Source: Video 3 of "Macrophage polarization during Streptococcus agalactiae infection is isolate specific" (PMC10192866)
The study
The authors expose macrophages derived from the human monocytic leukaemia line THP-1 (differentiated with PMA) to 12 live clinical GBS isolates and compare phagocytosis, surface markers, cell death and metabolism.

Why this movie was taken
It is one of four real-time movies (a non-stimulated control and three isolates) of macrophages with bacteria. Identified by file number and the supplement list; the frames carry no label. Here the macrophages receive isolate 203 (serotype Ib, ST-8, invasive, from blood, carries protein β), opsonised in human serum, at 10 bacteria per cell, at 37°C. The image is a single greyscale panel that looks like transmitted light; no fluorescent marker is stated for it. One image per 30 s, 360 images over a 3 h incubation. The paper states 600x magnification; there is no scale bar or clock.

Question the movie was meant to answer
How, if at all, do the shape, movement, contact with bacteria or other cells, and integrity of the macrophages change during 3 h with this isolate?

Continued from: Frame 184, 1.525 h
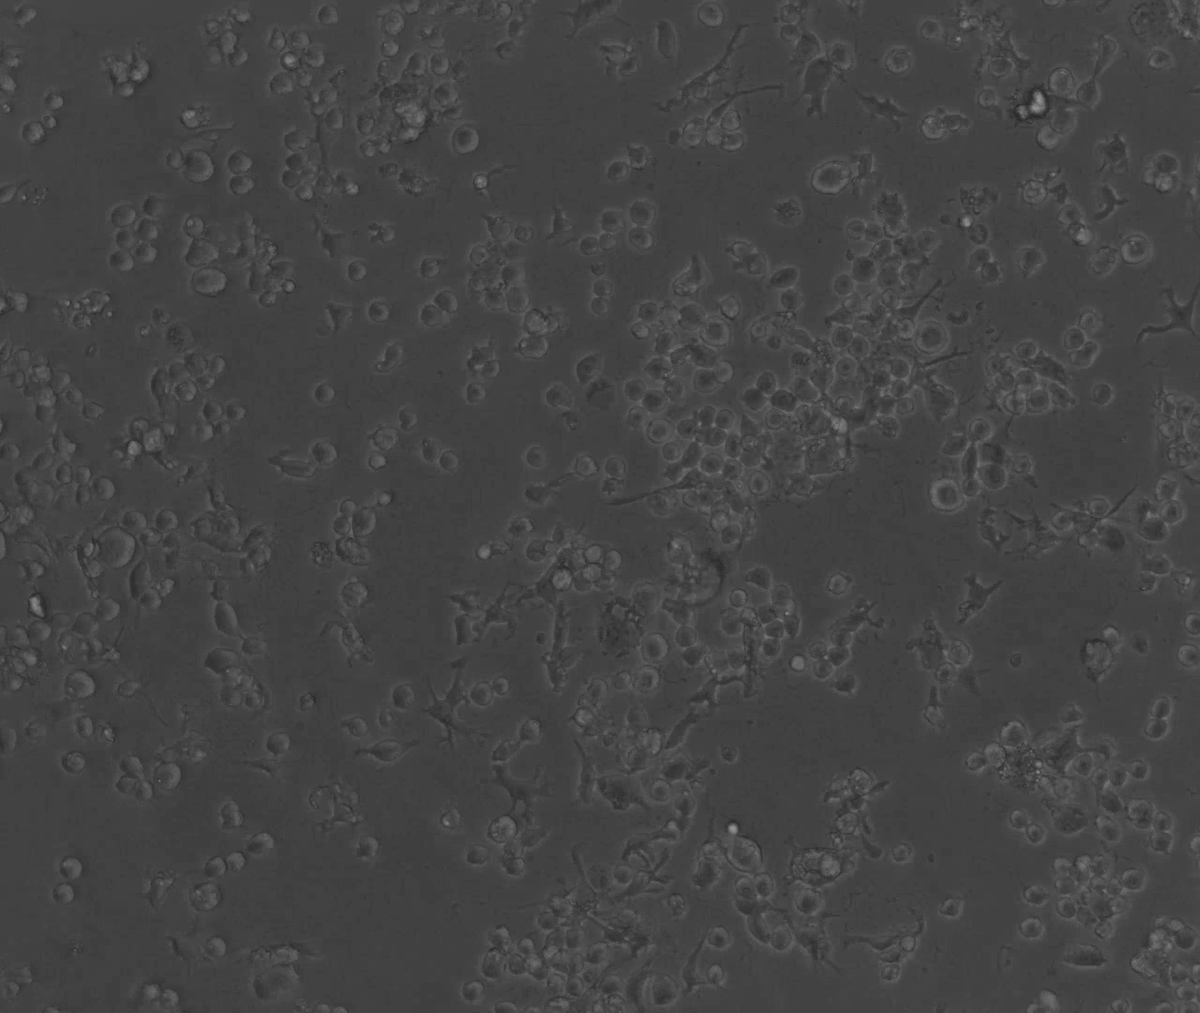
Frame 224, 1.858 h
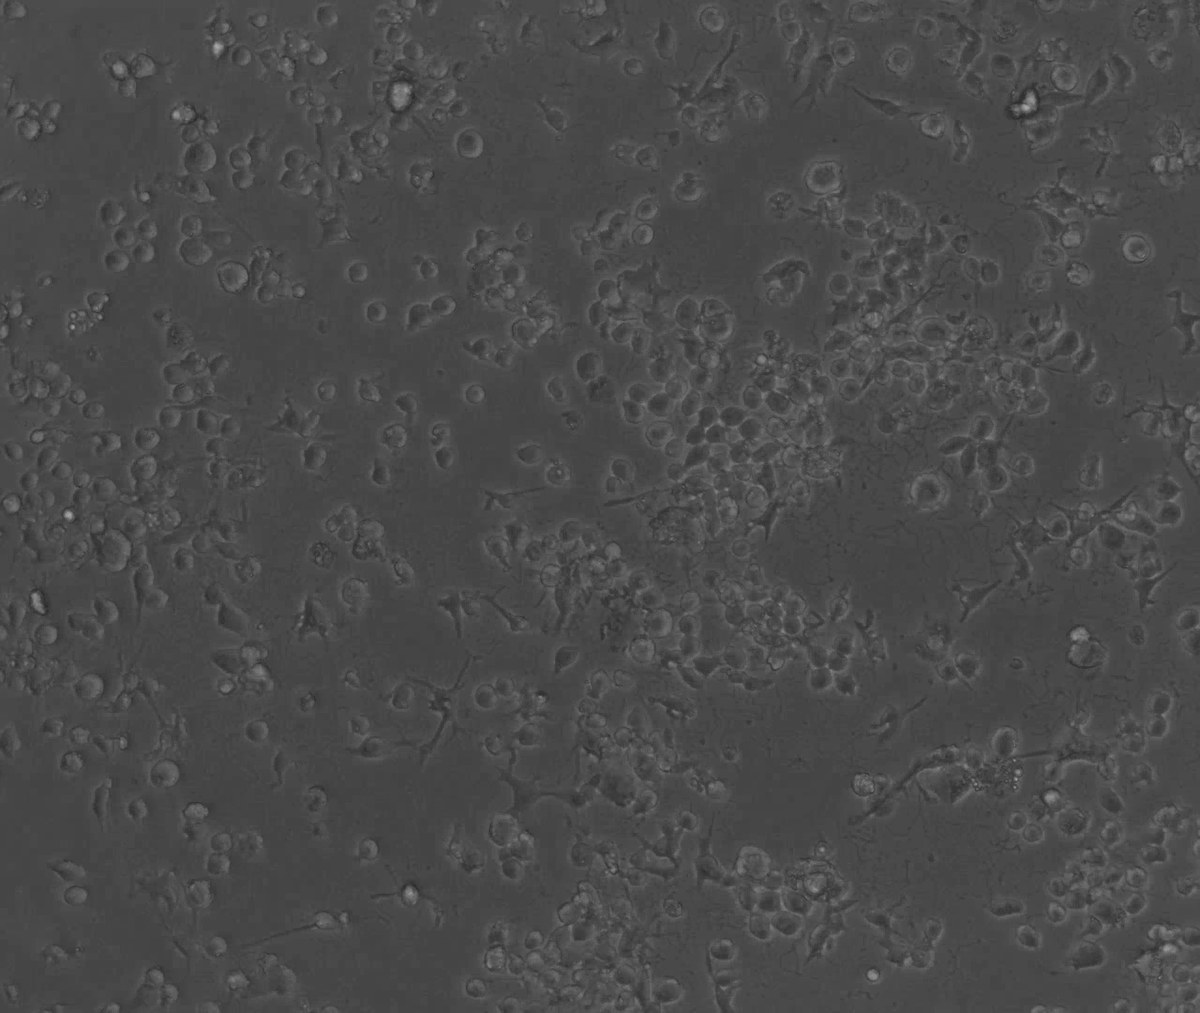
Bacteria outside the macrophages are probably multiplying. The fine, dark, thread-like marks in the open space below the right-hand cluster grow longer and more numerous from about 1.65 h, and by 1.86 h there are about a third more marks per cell-free area in the right half than at 1.53 h, while the unstimulated control shows no such rise. Growing GBS chains fit this better than retraction fibres or debris: the marks now change position within five minutes, as free chains would and fibres fixed to the substrate would not. Uptake is therefore not containing the whole inoculum, though uptake itself is still unproven.

The macrophages stay active. A spindle cell extends from the central cluster into that gap by 1.69 h and stays polarised, while compact neighbours in the cluster pack into a tight mosaic. Toward the lower right, elongated cells form a long bridge through a granular group, consistent with protrusion and traction. Beaded bodies beside it could be vesicles, blebs or fragments, so local injury is possible, but most cells remain intact. Neither packing nor stretching can yet be assigned to isolate 203.

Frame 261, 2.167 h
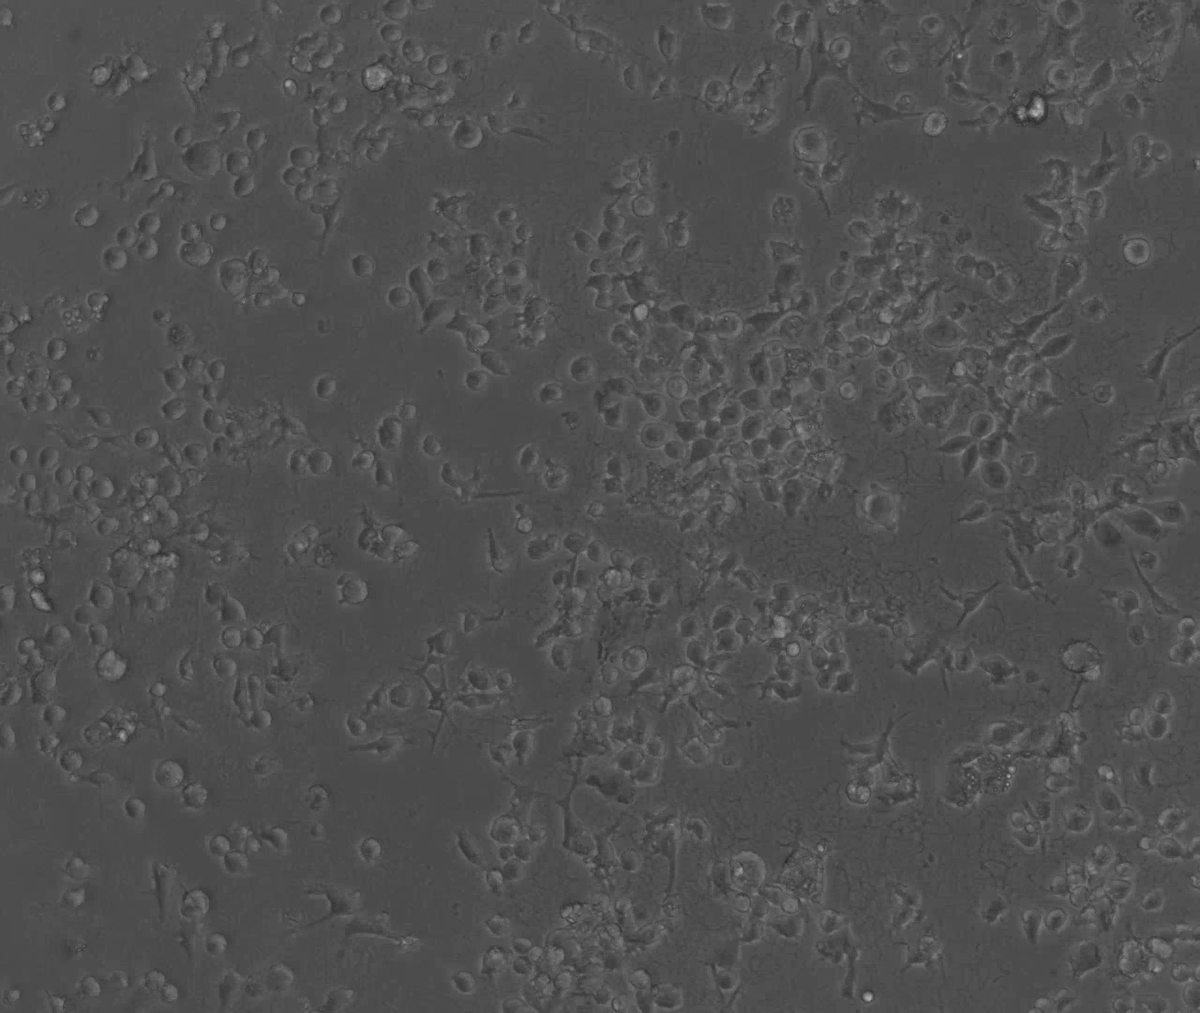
The extracellular bacteria appear to be outgrowing local clearance. In the gap below the right-hand cluster, the thread-like marks become denser and many look longer, with others spreading through the lower-right spaces. This strengthens my reading of them as streptococcal chains, lengthening as daughter cocci stay joined, although settling could add some. They persist beside living, moving macrophages, so contact is likely, but engulfment remains unresolved.

A large rounded macrophage within that gap shifts toward the central cluster; after about 2.02 h its smooth outline becomes ruffled, then flatter and fainter. Renewed adhesion and actin-driven spreading would explain this, perhaps prompted by bacteria, though early injury is possible. The lower cluster meanwhile gains a string of elongated cells reaching rightward, while the long lower-right bridge breaks up between about 2.07 and 2.12 h as a spindle cell arrives nearby. The central mosaic also loosens, so that packing was temporary. A few cells look vesicular or blebbed, but widespread lysis is still absent.

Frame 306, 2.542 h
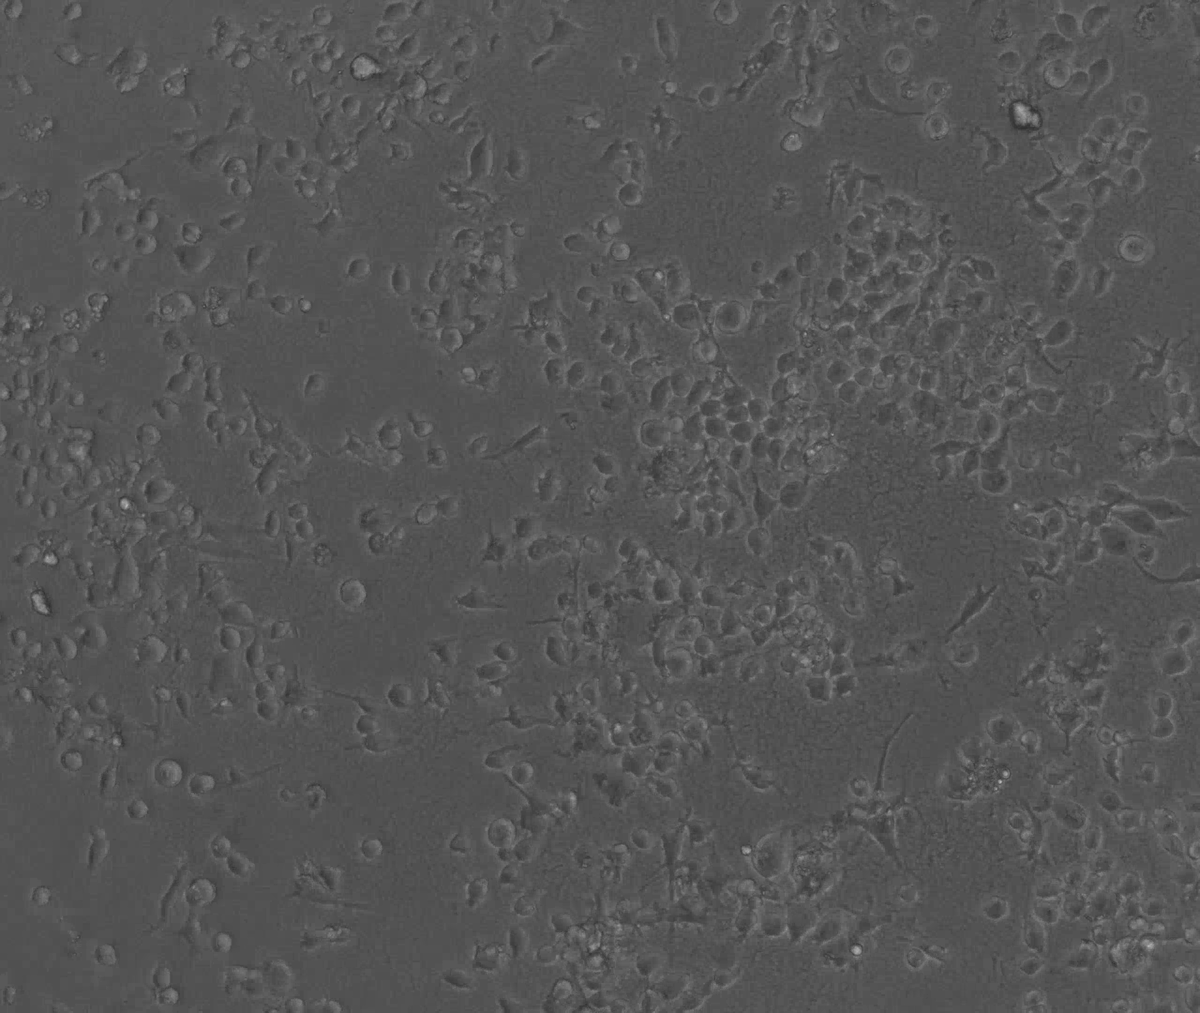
Streptococcal growth now appears to be outpacing the macrophages across much of the right half. The thread-like chains form a nearly continuous fine mesh in the gap below the right-hand cluster and spread into spaces above and below it, so division outside the cells is likelier than settling alone, though a small focus change could sharpen them.

Macrophages amid the mesh still move. The large ruffled cell in the gap rounds up near 2.35 h, then opens into a crescent and creeps about one cell diameter toward the lower cluster. This fits a broad actin-rich front and weakens my suggestion of early injury. A three-armed cell nearby becomes a bipolar spindle without leaving its place, probably by withdrawing one adhesion, while a star-shaped cell farther down lengthens one process. The central cells repack into a mosaic.

The large rounded, stalked cell at lower right shrinks from view, with a granular patch there by the end; collapse, movement or reshaping could explain it. Most macrophages remain intact, so bacterial expansion does not require mass lysis. Uptake is still unresolved.

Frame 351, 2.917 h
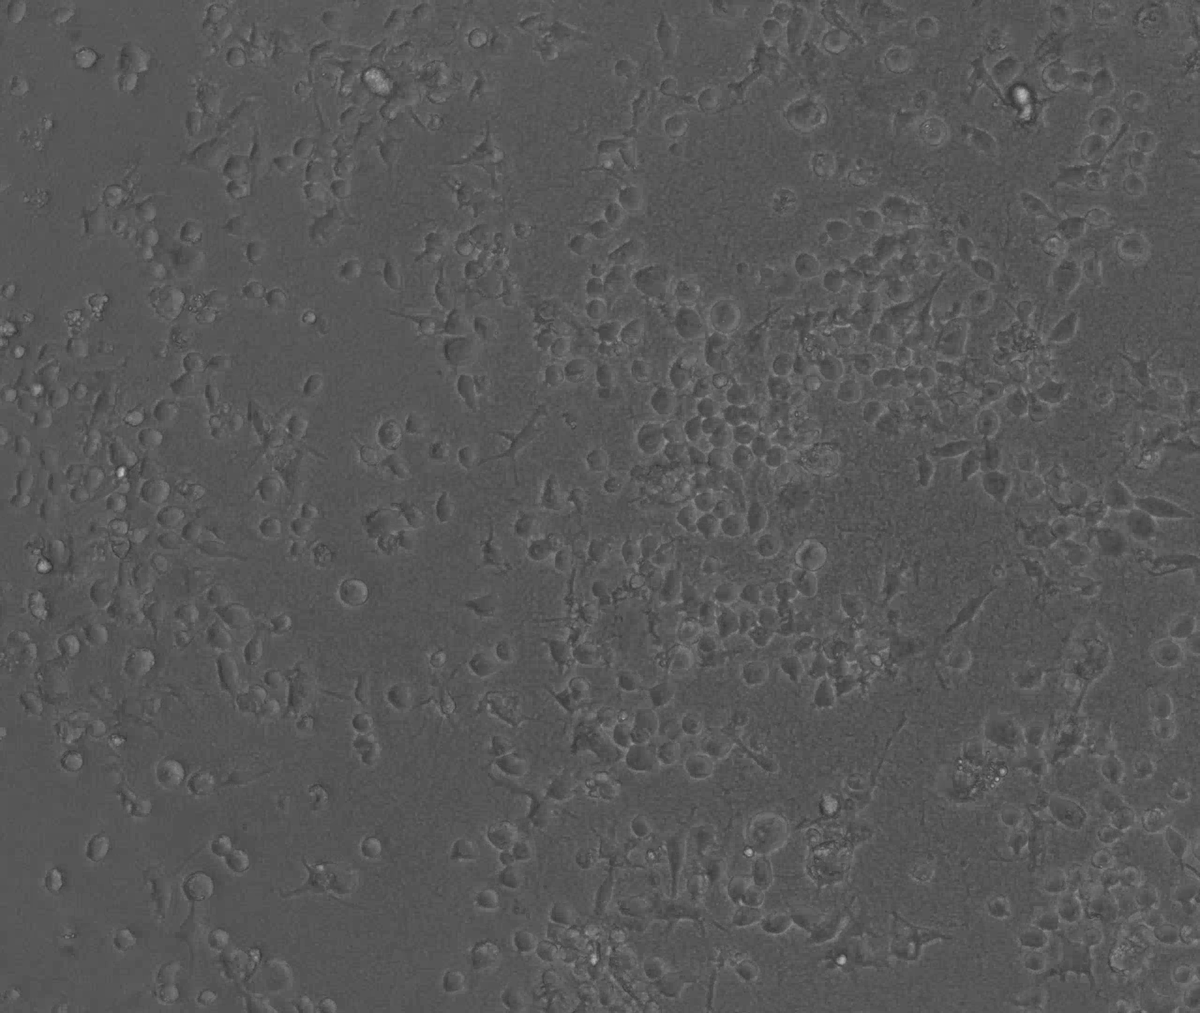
The streptococci appear to keep multiplying outside the macrophages: their fine mesh now fills the central gap more evenly and extends through the spaces above the right-hand cluster, so local uptake or killing is not clearing them. Individual engulfment remains unresolved.

The macrophages still remodel within this mesh. The crescent cell closes into a large round cell at the same place by about 2.62 h, flattens and blurs for a few minutes, and is round again by 2.73 h, after which it stays at the lower cluster's edge. Its broad front was therefore temporary, and this quick reversal with an outline that remains intact fits changing adhesion rather than lysis. The spindle in the gap briefly adds a third arm near 2.67 h, then becomes bipolar again, as expected of competing protrusions. Farther down, the star-shaped cell loses its broad body while a thin process persists, suggesting incomplete retraction, though injury is possible.

The central mosaic persists, but the right-hand cluster loosens. The beaded material already present in the lower cluster stays and includes a few bright, compact bodies from about 2.6 h, perhaps vesicles, blebs or fragments from local damage. Most macrophages remain intact, without widespread lysis.

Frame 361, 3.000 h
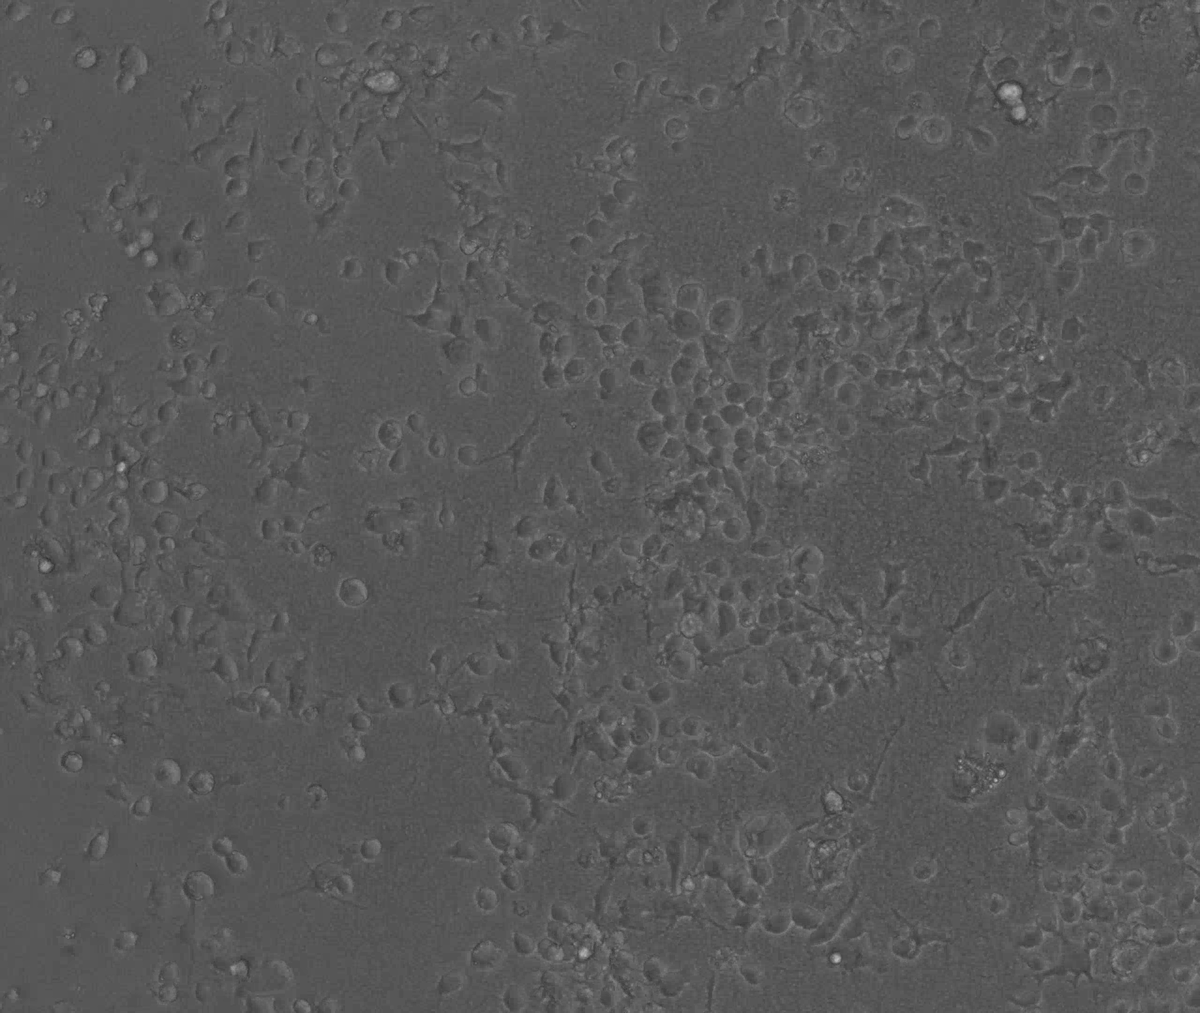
In the last five minutes, the macrophages keep remodelling within a bacterial mesh whose density barely changes, as expected if five minutes is much shorter than a streptococcal division cycle; its individual threads still shift, so they are not anchored fibres. Rounded cells in the right-hand cluster become angular, and pointed cells radiate around the beaded mass at the lower cluster's edge, consistent with renewed protrusion and adhesion, perhaps drawn by debris or bacteria. The mosaic keeps its core, but granular cells spread at its right and lower edges, obscuring compact neighbours.

The granular rosette at the right-hand cluster's far edge breaks up, and a small bright body appears there by 2.975 h and stays, so a shed bleb or local cell death is possible. Three bright round cells also appear at upper left, probably from loosened adhesion. The two-lobed refractile cell that condensed early is still present and has never spread again, as a dead, uncleared cell would behave.

Over three hours, these macrophages remain motile and mostly intact, with reversible spreading, rounding and clustering, while presumed extracellular streptococci expand. The unstimulated control also moves and changes shape but develops no mesh. Uptake was never resolved, and membrane integrity was not directly tested.

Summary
THP-1 macrophages hold the substrate through adhesions, push out actin-driven protrusions and retract them with myosin. In other work, serum opsonins let their receptors bind bacteria and trigger engulfment. At 0 h most cells were compact and rounded, in chains and clumps. Some changed surface shape within a minute, and by 0.4 h spindle and star-shaped cells were more numerous while others rounded up. These changes were often reversible: spread patches gathered into compact bodies, and bright rounded cells dimmed without bursting. One cell beyond the right-hand cluster instead condensed between 0 and 0.4 h into a refractile body that never spread again. From about 0.8 to 1.5 h some cells travelled into groups, and the central gap narrowed. Dark dots, probably streptococci, became denser between cells by 1.15 h, formed short threads by about 1.5 h, and made an extensive fine mesh by 2.5 to 3 h. The control developed no such mesh, so growth outside the cells probably outran clearance. Within the mesh the macrophages kept remodelling, and most still had intact outlines at 3 h.

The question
The movie answers it partly. Shape clearly changes: the mostly rounded population at 0 h becomes more angular, spindle-shaped and branched by 1.525 to 3 h, with repeated reversals. Movement includes remodelling on the spot, probable crawling and some passive drift, with one loose cell carried almost three cell diameters in 30 s. Cell contacts form and break; the central group is much more tightly packed at 1.525 and 2.167 h and keeps a mosaic at 3 h. Contact with bacteria is likely once presumed chains surround cells, but binding and uptake are not resolved. Outlines mostly persist, with a few condensed or beaded cells, so mass lysis is not seen, though membrane leakage was not tested. Unstimulated macrophages also round, extend spindles and move, so those behaviours are not specific to bacteria. The mesh is: it is absent from the control, present late with the two other isolates, and densest here. One movie per condition cannot show whether that density is a property of isolate 203.

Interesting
First, presumed bacteria accumulate between living macrophages, from dots by 1.15 h to a mesh at 3 h. Escape from opsonic uptake, saturation of the phagocytes, or regrowth could explain this. I am fairly confident of extracellular growth, because the marks lengthen, shift position and are missing without bacteria, but not of its cause. Labelled bacteria, extracellular and intracellular counts, and a protein β mutant would test it.

Second, cells extend and then travel into groups (by 1.33 to 1.5 h), and the central cells pack, loosen and repack. Chemokines, complement fragments or adhesion between cells could drive this, or it may be normal for this culture. I have low confidence in directed attraction, since some arrivals are drift. Tracking every cell here and in the control, with C5a-receptor or chemokine-receptor blockade, would test it.

Third, macrophage death looks rare. The cell that condensed by 0.4 h keeps two dark-rimmed, refractile lobes to 3 h, and a similar bright body lies in the upper-left group late on, probably one of the pair that travelled there. In other work a haemolytic serotype Ia strain lysed THP-1 macrophages more than its nonhaemolytic mutant at 5 to 10 bacteria per cell [PMC3617175], so the absence of mass lysis at 10 per cell is informative, although leaky cells can keep their outlines. I have moderate confidence that the early one died, but not that bacteria killed it, because it began condensing within minutes and the control also holds a long-lasting bright body. Propidium iodide, annexin V and LDH release would test this.

